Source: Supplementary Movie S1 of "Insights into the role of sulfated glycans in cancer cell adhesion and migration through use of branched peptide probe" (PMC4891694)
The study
The authors use NT4, a four-branched peptide that binds sulfated glycosaminoglycans (sugar chains on the cell surface), to test what these chains do in adhesion and migration of PANC-1 human pancreas adenocarcinoma cells.

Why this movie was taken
It belongs to the time-lapse wound healing experiments. Cells were grown to confluence on both sides of a silicone insert, which was then removed to leave a cell-free gap of about 500 µm. The supplied caption does not give the condition; this is most likely the control without NT4, to be compared with cells given 10 µM NT4. The surface (plastic, collagen IV or a fibronectin) is not stated. One panel with black borders; transmitted light, no fluorescent marker, 10x CytoSMART system. The methods give one picture every 10 min for 22 h for this assay (a Matrigel-covered version used 7.5 min for 42 h). No clock or scale bar is seen in the supplied frames.

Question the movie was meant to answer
How do the cells at the gap edges behave over time, in shape, protrusions, and direction and extent of movement?

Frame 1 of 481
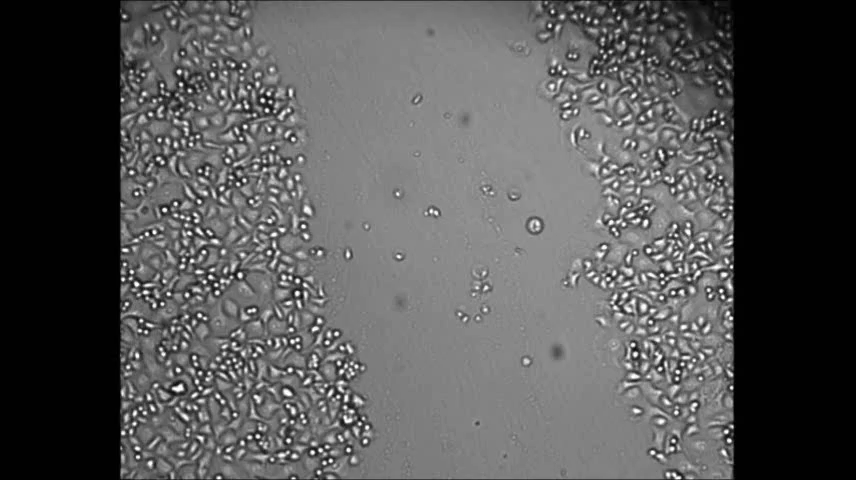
Two sheets of PANC-1 pancreatic adenocarcinoma cells face each other across a cell-free strip left by the insert, and the newly free edges give the cells open surface to invade. Such cells normally crawl by pushing out actin-driven lamellipodia, gripping the substrate through integrins, pulling forward with actomyosin and releasing the rear. Sulfated glycosaminoglycans on proteoglycans such as syndecans assist by binding matrix proteins and growth factors, and they are what NT4 would occupy. If this is the untreated control, as seems likely, it shows how edge cells protrude, keep direction and advance with those chains free.

At this point the gap is wide open and migration has barely begun. The sheets are loosely knit: spread, angular or spindle-shaped cells lie among many compact, refractile ones, with bare patches between them, so cell-cell cohesion is probably modest. The compact cells may be weakly spread, dividing or sitting on neighbours; one image cannot separate these. Most edge cells show no broad lamella toward the gap, though a few on the right margin have a thin, faint skirt or an elongated body, suggesting early spreading. The few rounded bodies within the gap were probably left when the insert came off; some may be living cells able to attach and crawl, others debris, and a single picture cannot tell which.

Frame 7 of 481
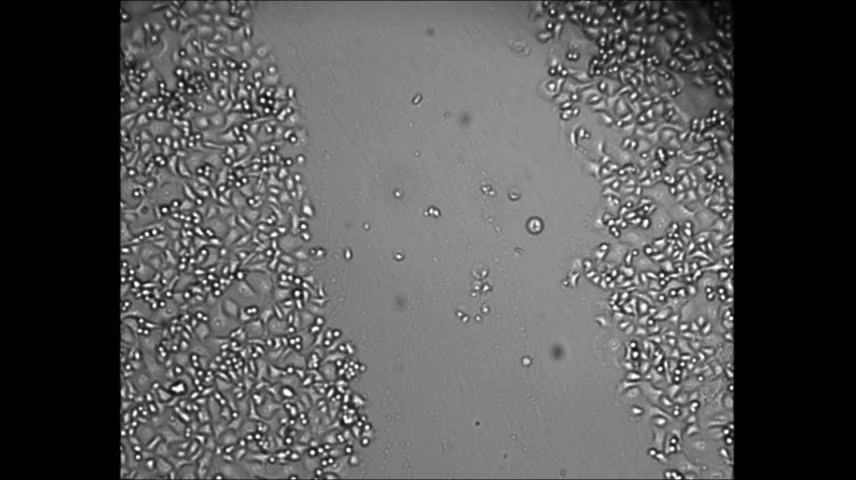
The PANC-1 cells have not moved or changed shape at all: both margins hold the same outline, no edge cell has gained a lamella, and the same spread, spindle and compact cells keep their places and neighbours deep in the sheets. The loose bodies in the gap are equally still, so nothing yet tests whether they are attached.

This stillness says nothing about cell behaviour, because these frames repeat one held picture and no time has passed in the dish. It cannot be read as a lag in which edge cells build adhesions and polarise toward the free surface; that would have to be judged from the next new picture.

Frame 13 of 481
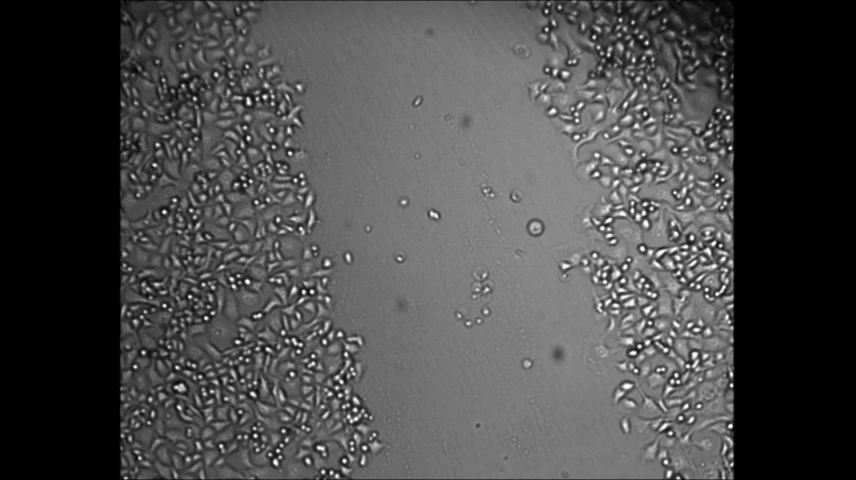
The PANC-1 sheets are actively migrating, with movement in the interior as well as at the margins. Edge cells on both sides have advanced only a little on average, about half a cell width, and by up to about a cell width in places. Behind them, many spread and compact cells have changed shape, position or neighbours. Such mixing suggests loosely coupled individual crawling rather than a rigid sheet pushed from behind.

The advance is uneven: on the right, an outlying cluster has a thin, fan-like skirt toward the open surface, probably an actin-driven lamella, and other edge cells are elongated or angular. Most isolated bodies in the gap barely move, suggesting attachment, though one has shifted and a neighbouring pair now forms a single elongated shape, so some may be living cells.

This is the first new picture since the start. Because cells throughout both sheets have already rearranged by then, any lag before migration was shorter than one picture interval.

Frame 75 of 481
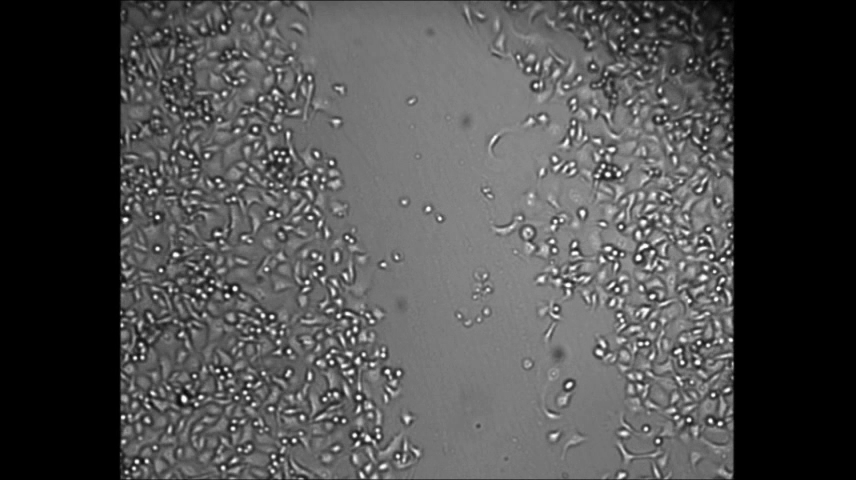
The PANC-1 cells are steadily invading from both sides, and the gap has narrowed by nearly a third since the start. The left sheet advances as a fairly continuous, ragged front. On the right, elongated and crescent-shaped cells run ahead of the sheet, some detached and some drawn out into thin processes, leaving bare pockets behind. This scatter supports weak cohesion; in other work, PANC-1 cells at a wound front carry less E- and N-cadherin than cells behind it (PMC11750806). Front cells probably pull themselves forward with their own lamellipodia and adhesions. The net bias into the gap probably comes from open space and contact inhibition by neighbours behind, although proliferation could add pressure.

One isolated body in the gap elongated and then became two separate bodies, suggesting division or a doublet coming apart. The ring-like cluster stayed fixed, while migrants reached the large round body near the right sheet.

Each picture is held for ten or twelve frames, so the cells have taken seven steps since frame 1. If the steps are about half an hour, which is a guess from the stated 22 h run, each edge is gaining very roughly 20 µm per hour, an ordinary crawling speed for carcinoma cells.

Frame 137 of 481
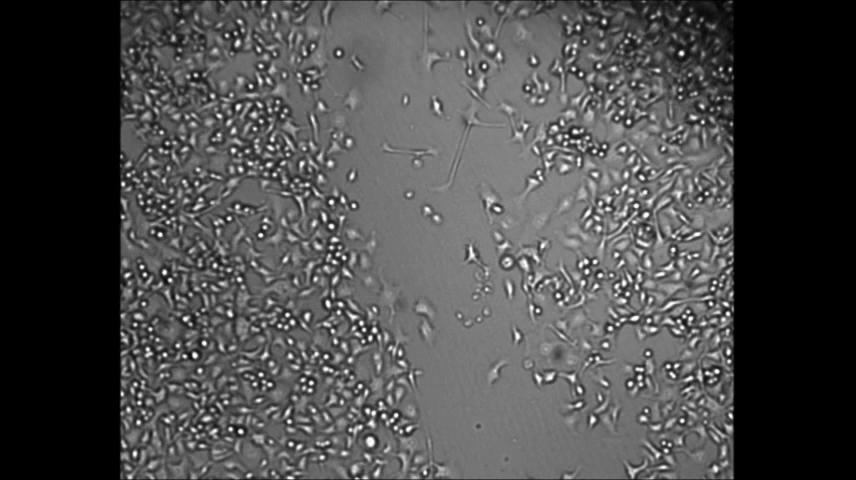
The PANC-1 cells are now invading more as scattered individuals than as two fronts, mainly from the right sheet. In the upper half, fan-shaped outliers gave way to cells with very long, thin arms reaching across much of the gap. One process first trailed back toward its sheet, so the cell body probably pulled ahead faster than rear adhesions let go; other arms may be new protrusions. The left margin advances less, though flat, faint cells with broad lamellae have detached from it. Progress is uneven: the lower right front gained little, and some outliers there shifted or rejoined neighbours.

At least some of the bodies left in the gap are living migrants: a pair near the left sheet elongated and moved to join others. The ring-like cluster stayed fixed, while the large round body shifted into the gap. Within both sheets, round cells cluster beside open patches, perhaps from rounding, division or crowding.

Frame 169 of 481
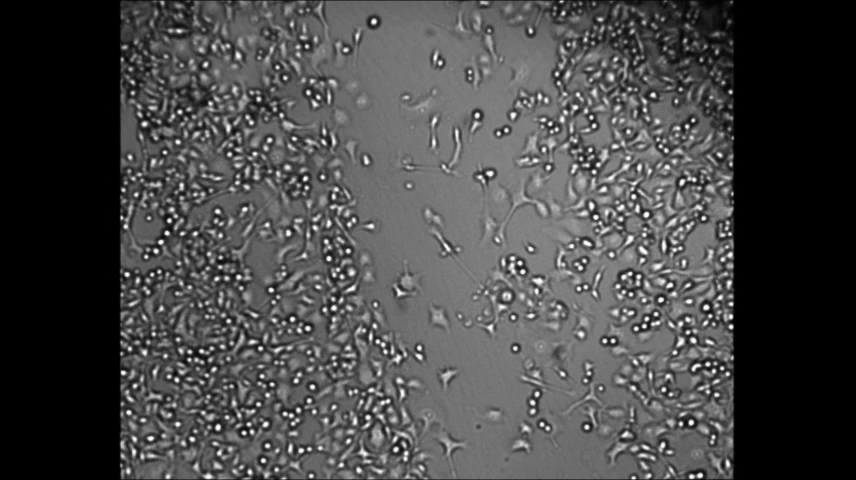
The PANC-1 cells keep invading as individuals, and the lower half of the gap, which lagged before, is now being populated. Branched and elongated outliers have left the lower right front, while flat, many-cornered cells from the left sheet stand well ahead of it. Neither continuous margin has advanced as far as these scouts.

The longest arm in the upper gap shortened to leave more compact, elongated cells, so such arms are transient, probably ending when one end loses adhesion and actomyosin pulls it in. Meanwhile, a star-shaped cell near the ring-like cluster moved farther into the gap, trailing a thin process, and a flat cell near the right margin became three-armed. Protrusions in several directions suggest exploratory, weakly persistent crawling.

An isolated scout in the upper gap probably divided: it drew in from an elongated shape, became a single large round cell, and then was replaced in place by two small adjoining bodies with no neighbour near enough to have joined it. In the right sheet, round cells gathered into a tight rosette and then loosened, which favours reversible contact or reduced spreading over division alone. The ring-like cluster remains fixed as migrants and the large round body crowd beside it.

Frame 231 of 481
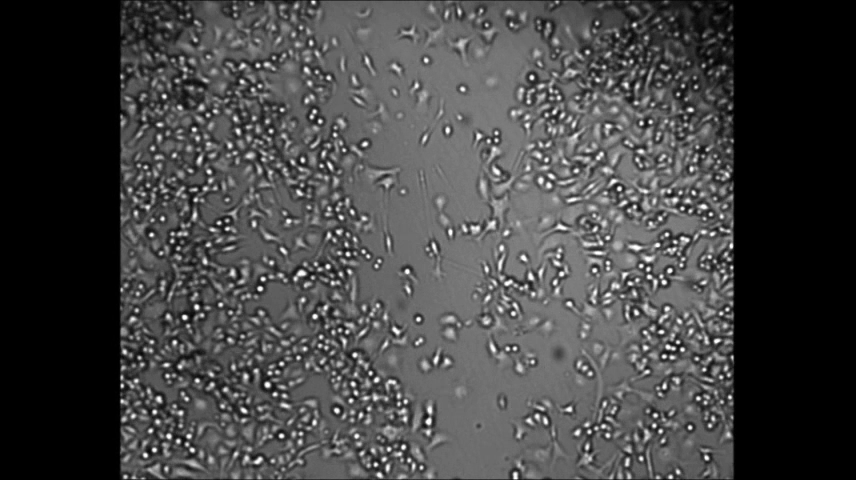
The PANC-1 cells are now colonising the upper gap from both margins, so spindle and many-cornered cells span it at cell-sized spacings without forming a continuous sheet. Cover in mid-gap there rose from about a third to a half, mostly early in the interval. The lower gap held the cover it had gained but added little, and keeps a clear corridor as the left front advances around its former scouts.

Several migrants show the pull-and-release cycle. The three-armed cell near the right margin drew one arm out very long, then the arm was lost as neighbours gathered there. In mid-gap, cells crawled along the gap rather than across it and drew out long, straight, nearly parallel threads, whose far tips stayed put as the bodies moved away. These are probably retraction fibres or tails still stuck to the substrate, which implies strong rear adhesion and movement not always aimed at closure.

Scouts are also multiplying: at least three gap cells rounded up fully and were each replaced by an adjoining pair, and some pairs then flattened as separate cells, as expected after mitosis. Behind the fronts, bare patches open in the left sheet and the right-hand rosette has dispersed, so the cells there are probably redistributing more than being pushed by crowding.

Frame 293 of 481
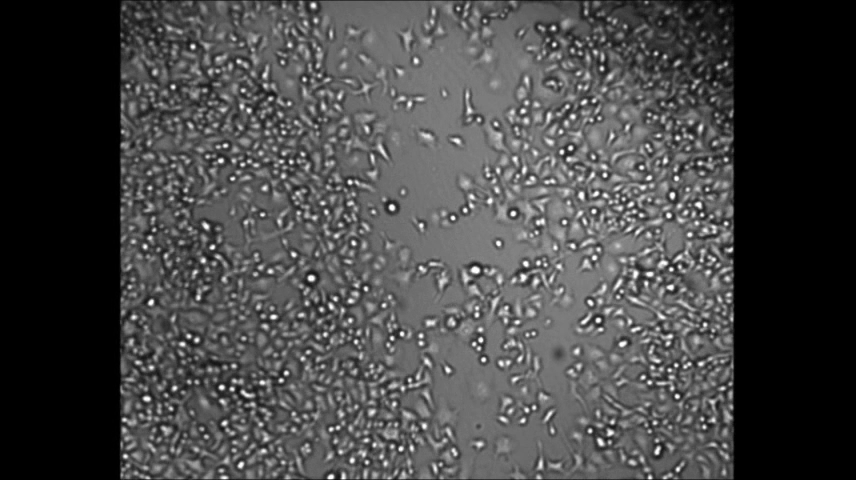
The PANC-1 sheets are now filling in and advancing as fuller margins, while a bare corridor persists between them. The largest gain is in the lower gap, where mid-gap cover rose from about half to 70%. Many cells behind the fronts are packed more closely, and the lower left sheet has closed most of its open patches even as its edge moved forward, although a patch remains midway along that sheet. Migration alone would tend to thin the sheet, so proliferation probably contributes. This weakens my view that redistribution dominated over crowding.

A flat scout near the top of the gap went through the whole sequence expected of mitosis: it contracted, stayed round for two pictures, became two adjoining bodies, and was followed by two flat cells in their place. Other large, bright, rounded cells at the margins and in the left sheet may be at the same stage.

In the upper gap, the long parallel threads are gone, as expected if retraction fibres or tails detach or withdraw. The scouts there redistributed without adding much cover: elongated cells gathered along the left margin and a central pocket cleared, while others still stand across the top. Compact and branched cells from the right now narrow the lower corridor, and new star-shaped outliers show that individual crawling continues.

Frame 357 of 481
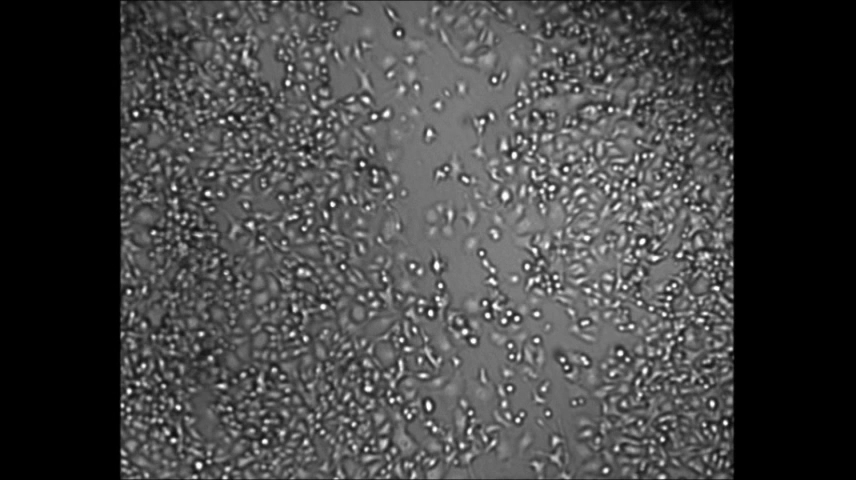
The PANC-1 cells are closing the gap mainly by joining margins to scattered migrants. In the lower half, the left sheet has reached the mid-gap groups, leaving a bare, slanting strip on their far side before the right sheet. The upper corridor also narrows, but stays open.

Along the left margin, several cells became long spindles lying parallel to the edge, then gave way to shorter cells. They may have been sliding along their neighbours, so alignment at the margin need not mean advance. Many gap cells are now compact and bright with few arms, suggesting reduced spreading between protrusive bouts, although mitotic rounding or a slight focus shift could contribute.

The patch midway along the left sheet has largely filled, and the right sheet is more evenly packed. Division is probably helping: near the left margin, one large rounded cell became two adjoining bodies that were followed by flat cells, another cell along that margin rounded up and then gave way to a pair, and a round cell inside the left sheet did the same.

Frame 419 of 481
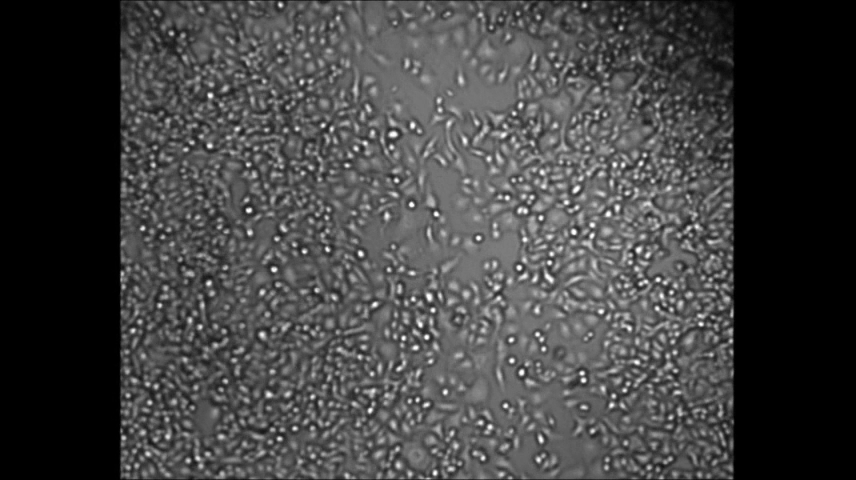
The PANC-1 cells are now bridging the gap, turning the corridor into separate bare pockets rather than zipping it shut from one end. In the upper half, spindle and curved cells gathered between the margins and now form a loose link from left to right, with open substrate above and below it. Lower down, the mid-gap groups also meet cells from the right sheet, and flat cells with compact ones among them occupy part of the former slanting strip. This supports closure by scouts and margins joining. Once cells meet, contact inhibition probably slows them there and leaves the pockets to fill later.

Cells in and beside the gap are also multiplying: two adjacent large round cells in the lower gap became a group of four, and single round cells near the top of the gap, in its middle and by the right margin each became a pair, so division probably supplies some of the cells that make the link. At the right margin, a short row of bright, rounded cells appeared and then dispersed, which could be rounding and respreading or division. Behind the fronts, the upper left patch closed and the right-hand patch shrank, but the lower left patch persists, so even crowded cells do not cover all free surface promptly.

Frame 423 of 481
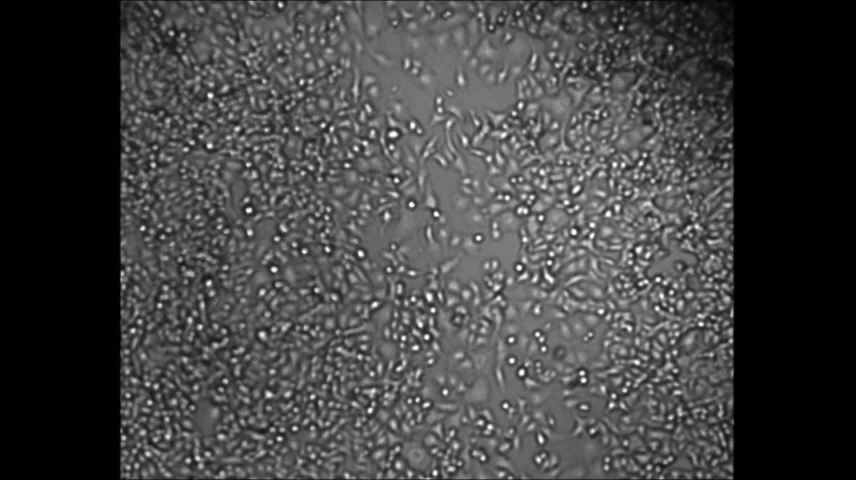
The PANC-1 cells show no visible change: the loose bridge of spindle and curved cells still links the two margins, the bare pockets above and below it keep their outlines, and even the bright rounded cells, whose shape could be expected to change soonest, look the same. Because cells deep in both sheets are just as still as those at the fronts, this is most likely one picture held over several frames, as earlier in the movie, and not a pause in migration.

The stillness therefore cannot be taken as contact inhibition taking hold where the sheets have met. That idea, and whether the bridge lasts or its cells pull apart as earlier scouts did, remains untested until the next new picture.

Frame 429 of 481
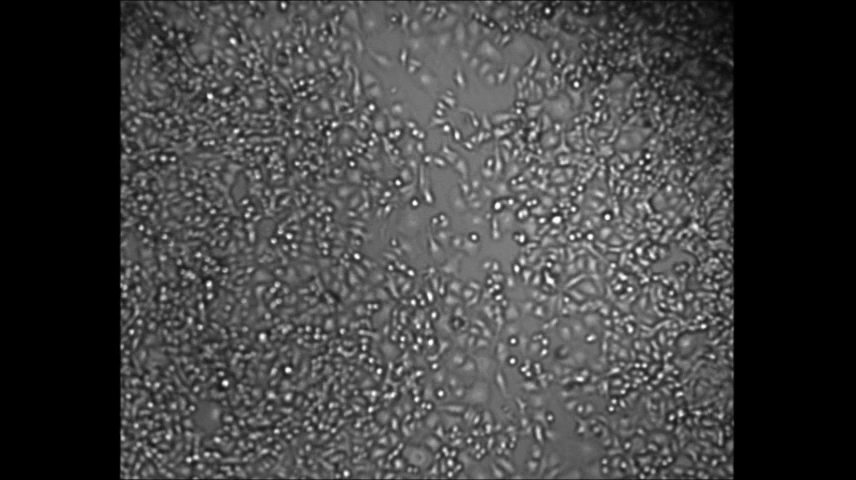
The PANC-1 cells are moving again throughout both sheets, which supports reading the last stillness as a held picture. The bridge survives but its cells are remodelling: many of the spindle and curved cells are now shorter and more compact, while a few elongated cells still reach between the margins. These cells are probably retracting and re-extending protrusions with weak cohesion. Contact has therefore not frozen them, although it may still limit their net advance, since the pockets above and below have changed little.

Proliferation gains support. In the bare patch inside the right sheet, one rounded cell has been replaced in place by two adjoining bodies, and large bright cells in the left sheet and near its margin have given way to small pairs. New bright, rounded cells appear elsewhere in the right sheet. This fits mitotic rounding followed by division, though neighbours moving together could mimic it. New cells would help fill the sheets while migrants bridge the gap.

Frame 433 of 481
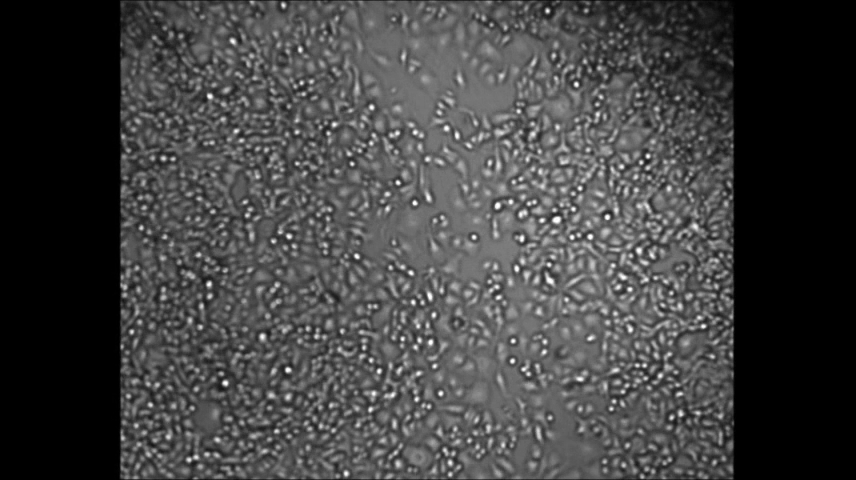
The PANC-1 cells show no visible change: the remodelled bridge keeps the same compact and elongated cells, the bare pockets above and below it hold their outlines, and cells deep in both sheets are equally still. As before, this is most likely one picture held over several frames rather than cells halting together, so it says nothing about contact inhibition or migration speed.

The possible divisions also stay untested. The two adjoining bodies in the right sheet's bare patch and the small pairs in and near the left sheet are unchanged, as are the bright rounded cells. If the pairs are daughters, they should respread and draw apart in later pictures, while cells rounded for mitosis should each give way to two. Neighbours that only met by chance could also separate, so division would need a rounded cell followed through the split.

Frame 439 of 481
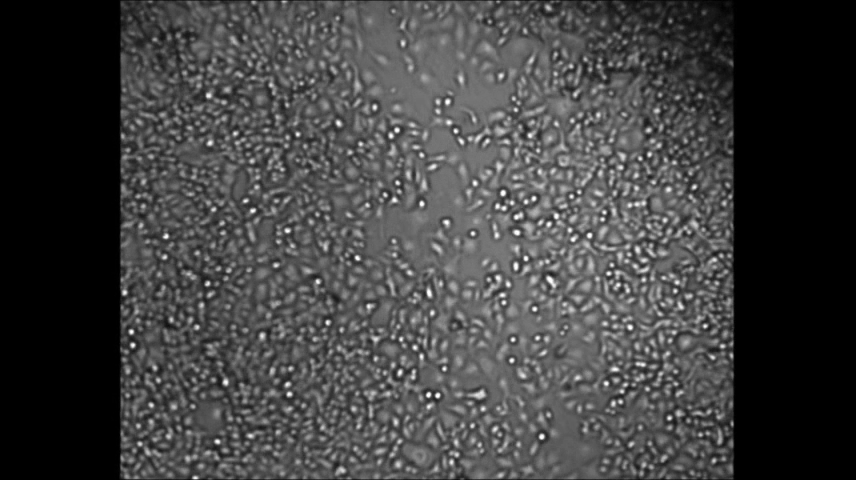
The PANC-1 cells are again rearranging throughout, and the stronger signal now is proliferation. In the right sheet, the large bright rounded cell that I left untested has been replaced in place by two small adjoining bodies, and another bright cell nearer the margin has also given way to a close pair. In the lower mid-gap, a single rounded cell has become two equal bodies side by side. This is what mitotic rounding followed by cytokinesis should leave, though the splits fall between pictures. One elongated cell in the lower gap has given way to a large bright round one, probably rounding for mitosis or retracting.

The bridge holds, but its cells are now more beaded and compact, and the long spindle below it has given way to shorter cells. Retraction without matching advance leaves the pockets open, so closure now looks slow despite active movement. The bare patch inside the right sheet has narrowed, and the pair there can no longer be picked out, so its fate is unclear.

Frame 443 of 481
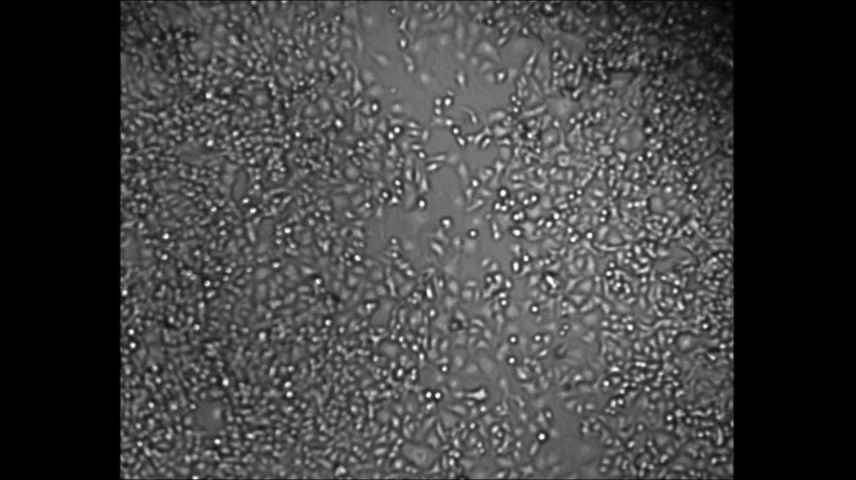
The PANC-1 cells show no visible change: the beaded bridge, the open pockets around it and the crowded cells deep in both sheets all keep their shapes and neighbours, including inside the lower left sheet. Since migrating, rounded and packed cells are all equally still, this is most likely another held picture and not a halt in crawling, so it says nothing about how fast the gap is closing.

The probable divisions therefore gain no new support. The two equal round bodies in the lower mid-gap still lie side by side, and the large bright round cell in the lower gap has neither split nor respread. The next new picture can test both: daughters should flatten and move apart, while the round cell should give way to two if it is in mitosis, or extend again if it had only retracted.

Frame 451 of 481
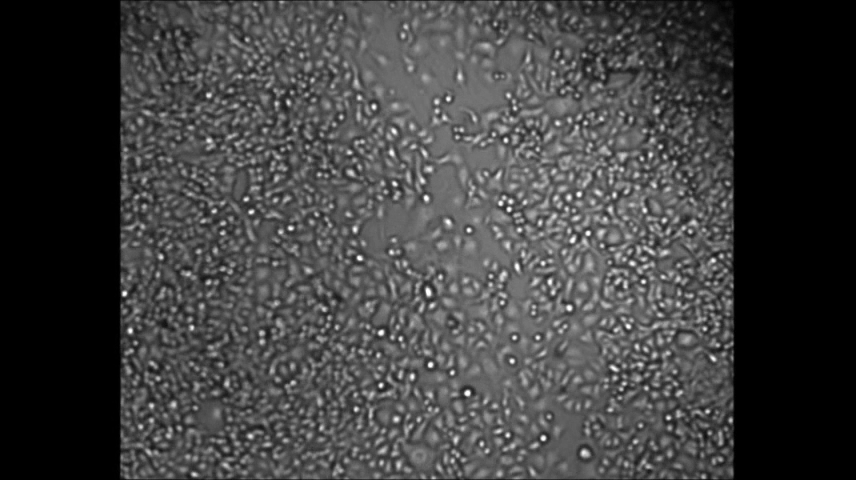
The PANC-1 cells are remodelling again, and the case for proliferation strengthens more than closure advances. In the lower gap, on the right sheet's side, a single bright round cell has been replaced in place by two small adjoining bodies. An elongated bright cell nearby gave way to two or three smaller ones, and a bright cell at the mid-gap right margin to a tight group of small bodies, so these probably divided, though neighbours gathering could contribute.

The two equal bodies in the lower mid-gap are gone from their place, as expected if daughters respread, but I cannot trace them. The elongated cell beside them gave way to a large bright round one, probably rounding for mitosis or retracting. The large round cell in the lower gap is still single, so its test remains open; another round body has appeared in the lower bare pocket, either rounded up or drifted in.

The bridge persists with shuffled cells, and the main pockets stay open, so added cells have not yet become cover.

